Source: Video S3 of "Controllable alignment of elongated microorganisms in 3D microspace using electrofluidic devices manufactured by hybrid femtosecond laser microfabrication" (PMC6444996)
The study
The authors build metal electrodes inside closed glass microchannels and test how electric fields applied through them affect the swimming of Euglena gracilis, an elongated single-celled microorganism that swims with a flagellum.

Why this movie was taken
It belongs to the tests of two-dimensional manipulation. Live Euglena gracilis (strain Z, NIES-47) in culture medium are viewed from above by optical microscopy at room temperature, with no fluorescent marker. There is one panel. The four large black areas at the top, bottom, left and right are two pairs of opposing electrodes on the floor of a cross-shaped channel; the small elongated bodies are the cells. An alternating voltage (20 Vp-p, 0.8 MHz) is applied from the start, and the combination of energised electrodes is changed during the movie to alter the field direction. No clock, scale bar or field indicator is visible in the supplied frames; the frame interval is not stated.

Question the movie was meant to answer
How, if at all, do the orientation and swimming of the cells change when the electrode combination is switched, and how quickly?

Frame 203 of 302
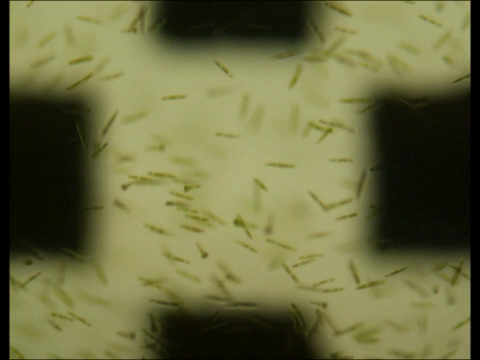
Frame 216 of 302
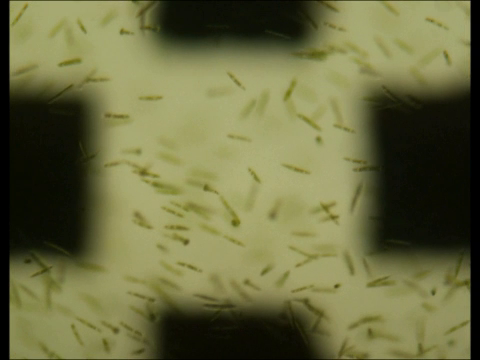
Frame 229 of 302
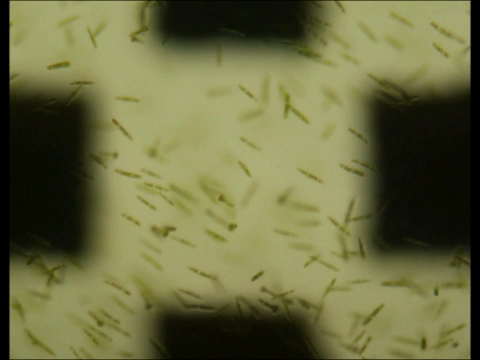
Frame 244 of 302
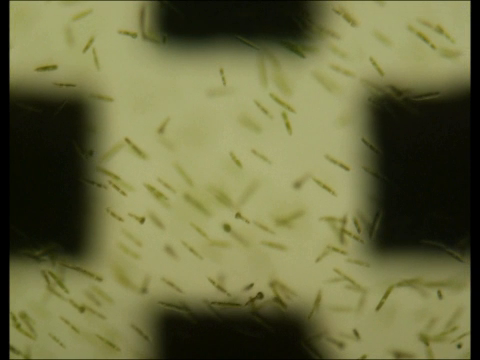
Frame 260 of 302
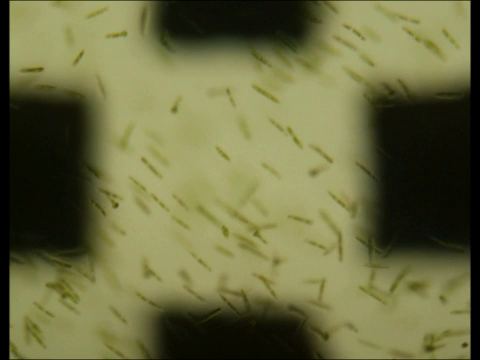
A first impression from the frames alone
A blurred cell rotates with the field change but stays roughly perpendicular to the population axis. Seen: around frames 190-207, while neighbours lie side-to-side, this blurred cell stands almost upright. As the population turns onto the top-left to bottom-right diagonal (about 216-250), it rotates in the same sense through roughly 40 degrees by eye. It then holds the old slant to frame 302, about 90 degrees from its neighbours, with little change of place. My notes called it stuck on the old slant, but the sheets show it turned during the switch. Known: a torque that pulls the long axis parallel to the field should take an upright cell the shorter way, in the opposite sense, onto the new diagonal. Other work on Euglena in radio-frequency fields reports parallel or perpendicular orientation depending on frequency. Inference: this cell may differ electrically (leaky membrane, altered interior), or sit at a depth with a different local field, so that it prefers the perpendicular. Alternatives are rotating flow acting on a tethered cell, attachment by one end, or two blurred cells swapping identity.

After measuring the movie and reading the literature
One end-anchored cell turns crosswise to its neighbours
While a switched electric field turned a crowd of Euglena onto a new diagonal, one out-of-focus cell, apparently held near one end, swung the same way and came to rest roughly at right angles to the others; why it did so cannot be settled from this one cell.

What is missing comes first. The claim that this cell prefers to lie across the field needs a reversed or repeated switch, a viability stain, depth imaging and flow tracers. None can be had from this footage, and the count is one cell and one switch.

The observation itself holds, with corrections. A blurred cell near mid-gap can be followed from about frame 137 to 302. Free-angle fits give about 92 deg at frame 192 and 53 deg at 237, while the population axis goes from about 178 to 142. The difference is 85-94 deg in all 13 fits from 192 to 252, then 96-102 deg. A linker that recovers the target finds it the only one of 10 long slow tracks with a median beyond 75 deg in each of two windows.

It does not simply stay in place. A point just past its upper tip moves 1.0 px rms over 192-247, while the centre moves 5.1 and the lower end 8.9. It swings about one end. It was also turning before the last switch: 136 to 100 deg at 147-157 and 108 to 92 deg at 167-192, with a steady population.

The first reader's argument is sound as far as it goes: an upright cell under the ordinary torque should have turned to 135 deg, and this one turned away. A reversed torque would give this sense, rate and end point. Against that, the cell was 10-23 deg off perpendicular before the switch and 6-12 deg off late on. Other blurred bodies also do not follow the field: one turns about 210 deg straight through the new axis, another stays horizontal. No separate perpendicular class appears once the target is removed. Among so many cells, a pinned one that stops crosswise could be chance; the shared start and stop speak against pure chance.

In S2 one upright blurred cell lasts about 40 frames in the field, then turns parallel. Lasting crosswise behaviour appears in 0 of 2 other movies opened.

The paper says perpendicular orientation was not observed. Figures 2, 3 and 7 and the full supplement do not mention this cell. Theory puts reorientation above 10 MHz for a model cell. Euglena can turn on the spot by themselves under strong blue light.

Seen: one pinned-looking cell turning with its neighbours, roughly crosswise. Untested: the cause. My odds: self-driven or contact swing about 50%, perpendicular-seeking about 22%, flow about 13%, the rest shared. The decisive test is to switch the field back: a perpendicular-seeking cell must swing back, a self-driven one need not.

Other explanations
1. Perpendicular-seeking cell, electrically different (about 22%). For: at the switch a parallel-seeking cell at about 90 deg should turn to 135; it turned to about 52, at about the population's rate, starting and stopping with it; it drifted toward perpendicular at 157-192. Against: 1 cell; off by 100-113 deg before and 96-102 deg after; no separate 90-deg class once the target is removed (8 of 126 blurred detections at 60-75 deg and 5 at 75-90 deg, frames 240-302; 14 and 16 of 207 in 130-205); pinned. 
2. Resting at the unstable perpendicular of an ordinary torque (about 5%). For: the S2 cell lingered about 40 frames. Against: after a 45-deg field change the target went the wrong way. 
3. Local flow on a pinned body (about 13%). For: the free end moves left, and a dark round cell just below creeps left. Against: a dark club-shaped cell to the right moves up and right and the fixed body at (219,92) does not turn. No flow map. 
4. Different local field at its depth (about 5%). Against: blurred neighbours align; the simulated field in Figure 2d is similar through the 100 um depth, for the two-electrode device only. 
5. Identity swap (about 3%). Against: continuous track with a fixed end.

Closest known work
Nearest: PMC6444996 (opened), the source. Same cells and field; it reports parallel alignment, says perpendicular was not seen, and says orientation may be parallel or perpendicular depending on frequency. It cites Ref. 23 as seeing no perpendicular orientation above 0.05 S/m; Ref. 23 itself was not found in the open library, so this is second-hand. Left as new: one pinned cell turning with the population at about 90 deg to it. 
PMC6001685 (opened): theory, three-axis ellipsoidal cell; reorientations only above 10 MHz, stable at 0.3 S/m and above. A model, not Euglena. 
PMC5325543 (opened): Euglena rotate on the spot or circle under strong blue light; self-driven turning, no field, no anchored end. 
PMC6451837 (abstract only): viability stain for Euglena. 
No paper found on a pinned Euglena in a turning AC field.

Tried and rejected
Identity swap: rejected by the continuous track. Steady clockwise vortex: not supported. General perpendicular class: none. A first linker missed the visible target, so its negative result is discarded; the second recovers it. It follows only 10 long slow bodies per window, so it is not a census of all cells. Early bar-filter tracks were pulled by crossing cells and are used only for other bodies and the population axis. Colour and width profiles for depth were inconclusive. A dark club-shaped cell also stayed about 70-90 deg from the population at 204-252; it drifts, is bent and probably tilted, so it is not counted, though it could be a second case.

